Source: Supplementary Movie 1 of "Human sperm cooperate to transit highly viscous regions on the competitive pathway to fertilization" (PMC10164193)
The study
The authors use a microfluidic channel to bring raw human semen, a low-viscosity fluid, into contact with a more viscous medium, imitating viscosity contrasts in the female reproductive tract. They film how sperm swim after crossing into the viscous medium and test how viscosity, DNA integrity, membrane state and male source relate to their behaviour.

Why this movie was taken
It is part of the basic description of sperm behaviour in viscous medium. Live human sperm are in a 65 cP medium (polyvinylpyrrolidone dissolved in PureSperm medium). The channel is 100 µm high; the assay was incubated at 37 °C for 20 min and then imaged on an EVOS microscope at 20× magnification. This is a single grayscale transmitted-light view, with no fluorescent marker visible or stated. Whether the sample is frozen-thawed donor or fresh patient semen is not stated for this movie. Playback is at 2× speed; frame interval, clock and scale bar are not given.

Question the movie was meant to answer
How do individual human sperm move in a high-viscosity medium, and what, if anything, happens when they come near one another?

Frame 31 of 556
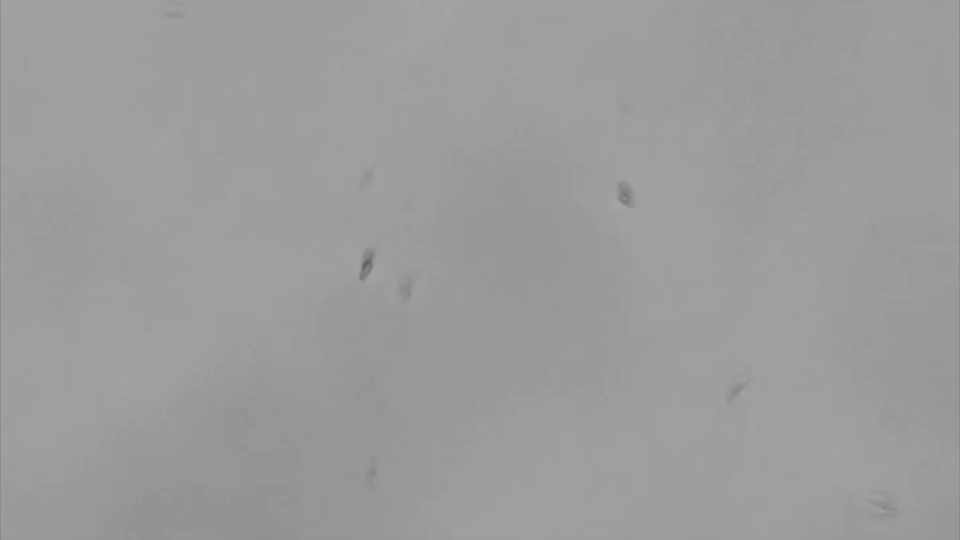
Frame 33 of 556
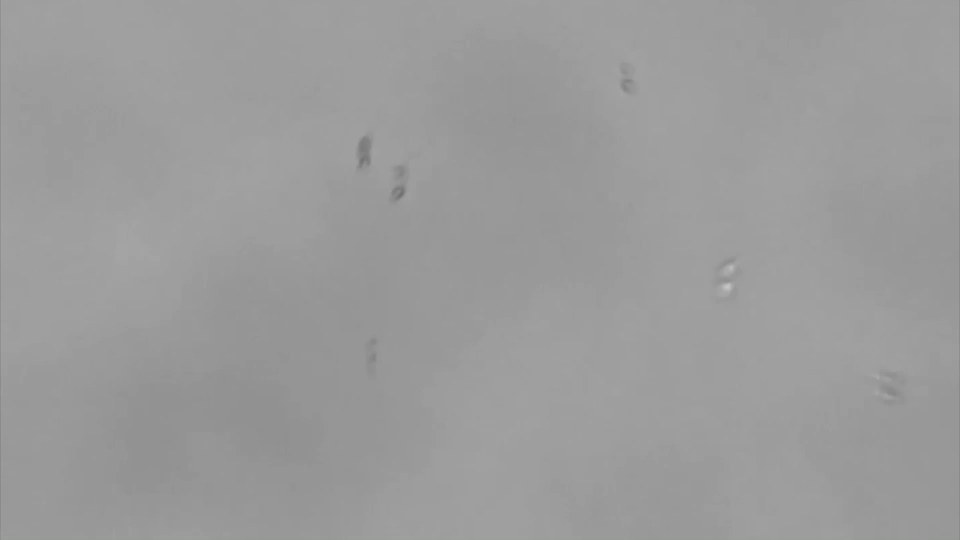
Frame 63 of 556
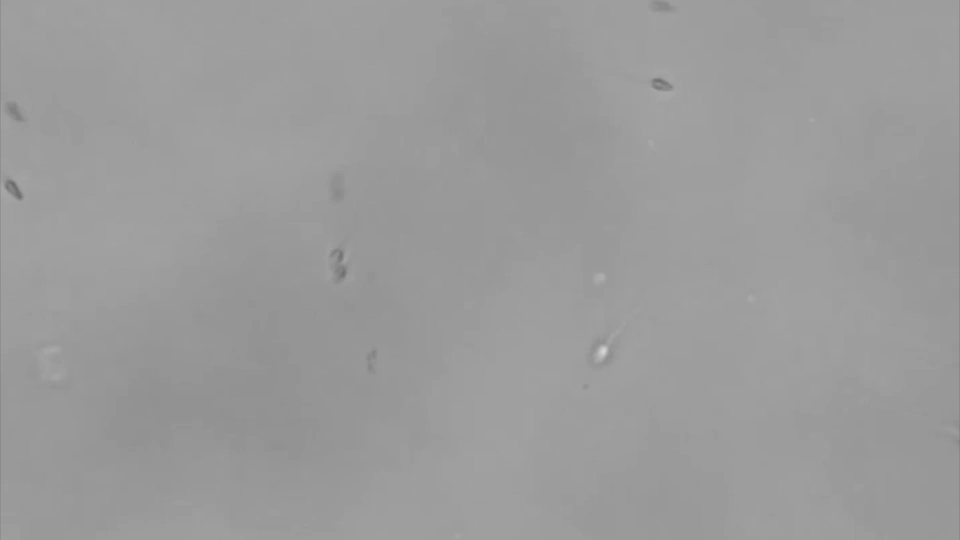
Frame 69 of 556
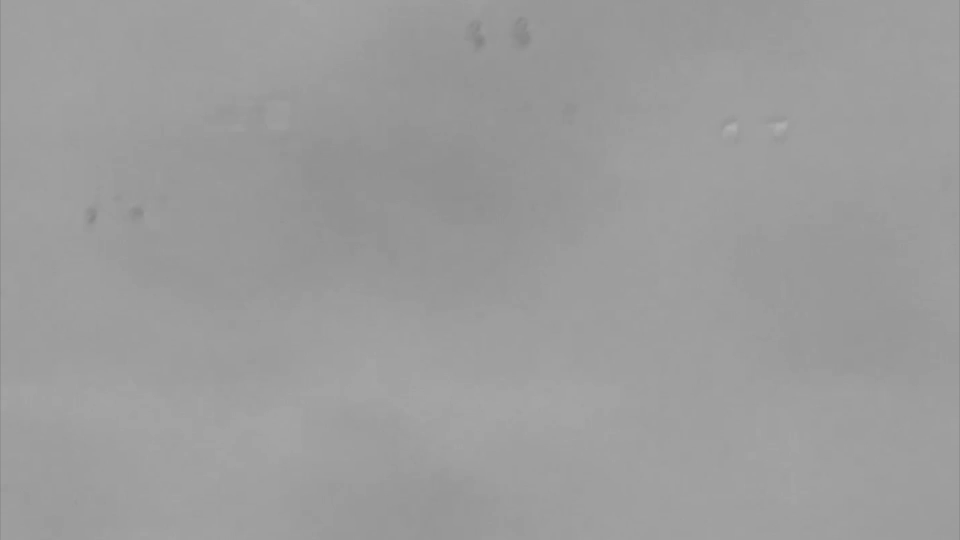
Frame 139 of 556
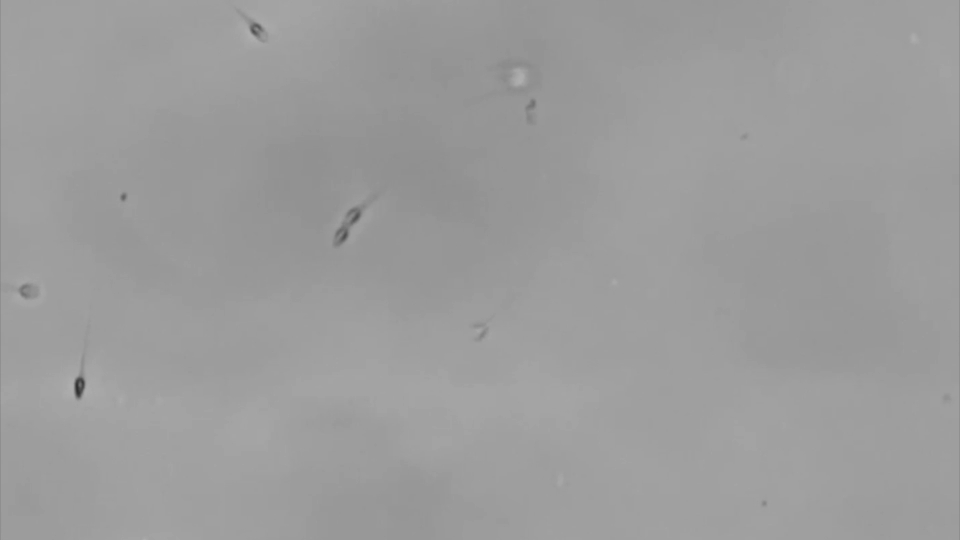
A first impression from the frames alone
Two free sperm meet, stay in contact, slide past one another and settle into a lasting head-to-neck tandem. Seen: two separately swimming cells converge and touch at an angle (about 41-44). They lie side by side, the lead changes, and the heads slide and overlap (about 71-96). A stable tandem follows from about 99 and is still present at 173, while a nearby immotile cell stays put. This is the only group whose assembly is on film. Inference: cohesion that survives sliding implies a labile contact, by weak membrane adhesion or close-tail flow, that can reorganise without breaking. Cell density is low, so crowding does not explain it.

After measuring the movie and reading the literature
Two sperm meet, slide and travel in tandem
In one filmed event, two human sperm in thick fluid met at an angle, slid until nearly level, and then swam on head-behind-head with the gap still lengthening and their heads darkening and brightening mostly in step.

What cannot be tested comes first: there is no depth, tails are barely resolved, and only one assembly is on film, so membrane contact and its cause remain inference.

Human sperm in a 65 cP polymer solution form small groups; that is the source paper's own result, and this movie was published to show it. The question is whether the first scene shows two cells sliding into a lasting tandem through a loose contact.

The meeting is real (1 of 1 event). Two cells at equal speed, on courses 35° apart, close from 110 to 55 px and touch in projection at about frame 42. The same pair is recognisable after the stage move, beside an immotile cell that stays put. They shift along each other: the head offset along the path falls from about 15 to 5 px, the cells lie abreast, and it then grows to about 26 px, with reversals on the way (81-88, 126). Rolling about the swimming axis alone would leave this offset unchanged. That caution matters: in Movie 5 a pair rolls so that the leading side alternates, and in this movie's later pair the lateral offset changes sign while the axial offset holds at 14.6±1.2 px.

Two points of the first reader fail. A change of lead is not shown: the lower cell is ahead or level wherever identity is clear. And the tandem is not settled at 99; it lengthens until about 146. A scene cut limits persistence to frame 173.

One addition: from 99 the two heads flash mostly in phase, r=0.93 by fitted ellipses and 0.75 by independent boxes, with some windows near zero, against 0.04 for one unrelated cell. Earlier values are 0.06 and -0.24, but from too few flashes to prove a change, and the fitted traces already agree from about 88. In-phase flashing suggests coupled roll and argues against chance parallel tracks, without excluding them. The pair was also slower than its members before contact, so no benefit of pairing appears in this event.

The interpretation, cohesion that reorganises without breaking, is partly supported. Slipping adhesion and flow between close tails fit equally well. Contact alone does not make a pair: in Movie 6 an overlap simply separates.

The paper reports approach angle, midpiece attachment, about 7 s to formation and a staggered result, and Fig. 1a pictures rearrangement. Bull sperm pairing by adhesion plus hydrodynamics is known. None of 5 other movies showed an assembly. What is left is a measured detail of one published event.

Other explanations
Rivals (a) and (b) concern what holds the pair and are variants of the above: (a) hydrodynamic coupling of close flagella without adhesion, about 0.4; slip beyond one head length fits it well. (b) Adhesion that slips, including the trailing head creeping down the leader's midpiece, about 0.4; the paper places attachment at the midpiece. Not separable here. Against the sliding claim: (c) two cells at different heights sharing a course, about 0.15; for: Movie 6 overlap that separates, no depth; against: long shared path and in-phase flashing. (d) Rigid pair rolling or pitching, about 0.1; Movie 5 shows rolling with alternate leading side; against: axial change, which needs pitch out of plane. (e) Fitting error, blur or overlap, about 0.1 for the overall trend, likely for single frames; against: the trend is visible in the crops.

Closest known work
Nearest, opened: PMC10164193, the source; same event type and same movie, reporting approach angle, attachment, time and staggered outcome; left over is only the measured slip, the continued lengthening and the in-phase flashing in 1 event. PMC9591104 (opened, passages): bull sperm bundles, over 80% pairs, attributed to hydrodynamic and adhesive interactions, mostly non-capacitated; flagella may synchronise; no sliding assembly in the passages read. PMC6197292 (opened, passages): simulated human sperm clustering and alignment in methylcellulose; no head-to-neck assembly in the passages read. Not opened, search abstracts only: PMC9535079 and PMC5466690 (bull sperm dynamic clusters that cells enter and leave, viscoelastic fluid), PMC4123693 (Peromyscus aggregates), PMC7463926 (bovine head-to-head agglutination).

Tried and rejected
Lead exchange: not shown. Stable tandem from 99: rejected, offset rises from 17 to 26 px. Monotonic rise: rejected, see 81-88 and 126. Phase locking starting exactly at 99: withdrawn, the fitted traces vary together from about 88. Speed gain on pairing: not seen, 4.1 before and 3.2-3.4 px/frame after. Linking this pair to the one at 177-555: rejected, scene cut. Focus or exposure as cause of in-phase flashing: unlikely, 1 unrelated cell r=0.04. Slip at each flash: not claimed, no step at 169. Times and µm speeds: not given, frame interval and scale not stated. Movie 5 crops with wrong centres were redone.

